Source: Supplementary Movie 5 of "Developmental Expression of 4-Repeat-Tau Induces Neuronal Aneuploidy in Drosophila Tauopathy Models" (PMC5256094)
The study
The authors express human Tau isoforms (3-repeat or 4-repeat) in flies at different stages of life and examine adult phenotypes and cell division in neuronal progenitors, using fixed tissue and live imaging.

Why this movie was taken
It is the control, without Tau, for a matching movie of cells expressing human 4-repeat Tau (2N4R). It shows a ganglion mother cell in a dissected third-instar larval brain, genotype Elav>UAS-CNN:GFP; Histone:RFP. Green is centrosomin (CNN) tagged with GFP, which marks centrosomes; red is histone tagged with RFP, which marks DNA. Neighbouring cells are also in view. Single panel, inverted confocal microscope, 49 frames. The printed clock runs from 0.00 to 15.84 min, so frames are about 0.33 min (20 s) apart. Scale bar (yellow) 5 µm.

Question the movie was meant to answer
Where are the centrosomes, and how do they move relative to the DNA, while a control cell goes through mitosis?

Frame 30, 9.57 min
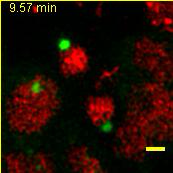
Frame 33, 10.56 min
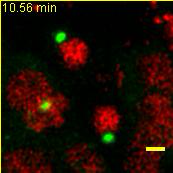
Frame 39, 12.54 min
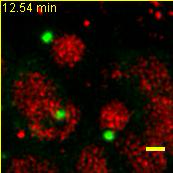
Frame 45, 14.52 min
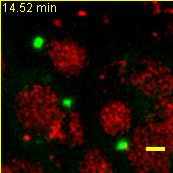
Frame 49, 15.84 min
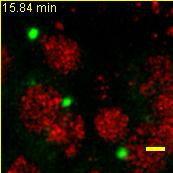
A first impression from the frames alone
The straight anaphase axis bends into an arc: both centrosomes shift to the same side of their daughter nuclei. Seen: at 9.57 min the pole-chromatin-chromatin-pole line is almost straight (by eye, about 10° of total bend). By 10.56 min it bends by roughly 40°, and by about 11.5-13.5 min by roughly 60-70°. Both centrosomes are displaced toward the flank facing the neighbour with the bright CNN focus. The bend then partly relaxes by 15.84 min. The notes record a small axis turn, and one centrosome shifting around its nucleus, but not this coordinated same-side movement. Established: in some other dividing cells, daughter centrosomes or nuclei reorient in telophase relative to the midbody or a cell contact. Inference: asymmetric furrowing, a polarised cortex, or early re-polarisation of the two daughters could swing both centrosomes to one side. The centrosome position inherited by newborn neurons could influence later polarity. Alternatives are both nuclei rolling, or compression by the neighbour.

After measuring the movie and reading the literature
Both centrosomes swing sideways as cell division finishes
In one control fly brain cell, the straight line joining the two centrosomes and two new nuclei bends into an arc of about 90 degrees late in division and then partly straightens; the cause is unknown and no second cell in these movies shows both sides doing it.

The cause cannot be settled here: no depth information, no membrane, midbody or microtubule label, and only one division in which both daughters can be followed. What is seen is the bend itself, in that one cell.

In late anaphase the two centrosomes and two chromatin masses lie nearly on a line (16° at 9.57 min). Over about three minutes they form an arc of 93° at 12.87 min, which opens to 36° at the last frame. Both centrosomes lie on the left neighbour's side, about 4 µm off the line at the peak. Position errors of 1.5 px cannot produce this. The first reader underestimated the peak but had the side, onset and recovery right.

The nuclear axis turns only 7° from 9.57 to 12.87 min while the centrosome directions swing by 35° and 41° in opposite senses. Daughters tilting on their bridge would do this; so would two separate centrosome movements. The lower centrosome truly swings, since its reach along the axis falls from 5.0 to 3.1 µm at nearly constant distance from the nucleus. The upper one keeps its reach and only gains distance, which also fits a turn in depth. The lower spot's brightness varies with the bend, another warning about depth.

Two tests went against a simple story. The bend does not follow the gap to the neighbour's chromatin (rho -0.14), and the neighbour's centrosome is nearest after the peak. The two swings share a slow trend but not frame-by-frame changes, so coordination is not shown; two centrosomes land on the same side half the time by chance.

Replication: 0 of 5 other movies show the two-sided arc, and none can test it fully. In the control spindle movie, 1 of 2 divisions has one pole about 20-40° off axis; the other stays within 14° (coarse). In the Tau movie one centrosome moves around its nucleus.

Sizes need caution. By the printed bar the poles end 39 µm apart, very large for a ganglion mother cell, and nuclei look larger than in movie S1 under a similar bar. Scale bar or cell identity may be wrong; angles are unaffected.

The paper does not report this. Fig. 5B shows this cell but stops at 9.90 min; Fig. 4 and supplementary figure 3 show other stages and markers. The nearest opened paper describes telophase rearrangement in mouse epidermis. I judge this an unreported single example of ordinary telophase rearrangement. Three-dimensional tracking with a midbody or membrane label in many control divisions would decide.

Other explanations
1. Each centrosome moves separately about its own nucleus during mitotic exit and both happen to go the same way (about 30%). For: no frame-to-frame coupling; centrosome-nucleus distances grow to 9.9/8.0 µm; a centrosome moves around one nucleus in S6; S1 has one off-axis pole and one nearly straight division. One division gives about a one-in-two chance of same side. Against: similar size and timing of the swings.
2. An existing arc turns into view, or depth changes inflate the bend (about 20%). For: upper along-axis component is nearly constant while length grows; lower spot flux varies with bend; 2D only. Against: the lower along-axis component falls from 5.0 to 3.1 µm, which a rigid turn about the nuclear axis would not give. Projection can only shorten a distance to a line, so the 4 µm offset at the peak is a minimum if the spots and nuclei were imaged together.
3. A shared cue, re-polarisation or one-sided furrowing draws both centrosomes to one side (about 10%). For: same side. Against: n of 1, no frame-level coupling, partial relaxation within 3 min, no landmark label.
4. Drift, segmentation or duplicated frames: effectively excluded for the measured angles.

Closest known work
PMC6959978 (opened, keyword passages) is the nearest: telophase correction in mouse epidermis. Same: a dividing pair rearranges after anaphase in relation to its contacts. Different: it corrects the division axis through basal contact and adhesion; the passages read do not report both centrosomes moving to the same side. Left as new: a measured transient pole-nucleus-nucleus-pole arc in one fly brain progenitor.
PMC6138640 (opened, keyword passages): larval neuroblasts orient division using the last-born daughter. Same tissue; different question.
Not opened, abstracts only: PMC4958339 (wing disc spindle angles), PMC6983721 (C. elegans furrow asymmetry and apical midbody migration), PMC5653239 (centrosome retention in delaminating vertebrate neurons).
From memory, untested leads: centrosomes moving towards the midbody late in division; inherited centrosome position in newborn neurons.
Eight searches returned no description of this arc; the searches see titles and abstracts only.

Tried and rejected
Segmentation error as cause: rejected (three thresholds; position-error simulation).
Stage drift: rejected for angles, which translation does not alter.
Neighbour pushing as cause: not supported (rho -0.14 with gap; closest approach after the peak). The gap measure is a single line profile; frame 28 gave 0 because the line hits the cell's own chromatin.
Frame-to-frame coupling as proof of coordination: came out negative.
Pure rigid turn of a fixed arc: rejected for the lower centrosome, not for the upper.
Outlining the dividing cells from green background: failed.
Automatic S6 tracking: noisy, one clearly wrong nucleus at frame 124; used only with enlarged frames.
S1 angles: hand-seeded, about 4-6 px pole distances, so coarse.

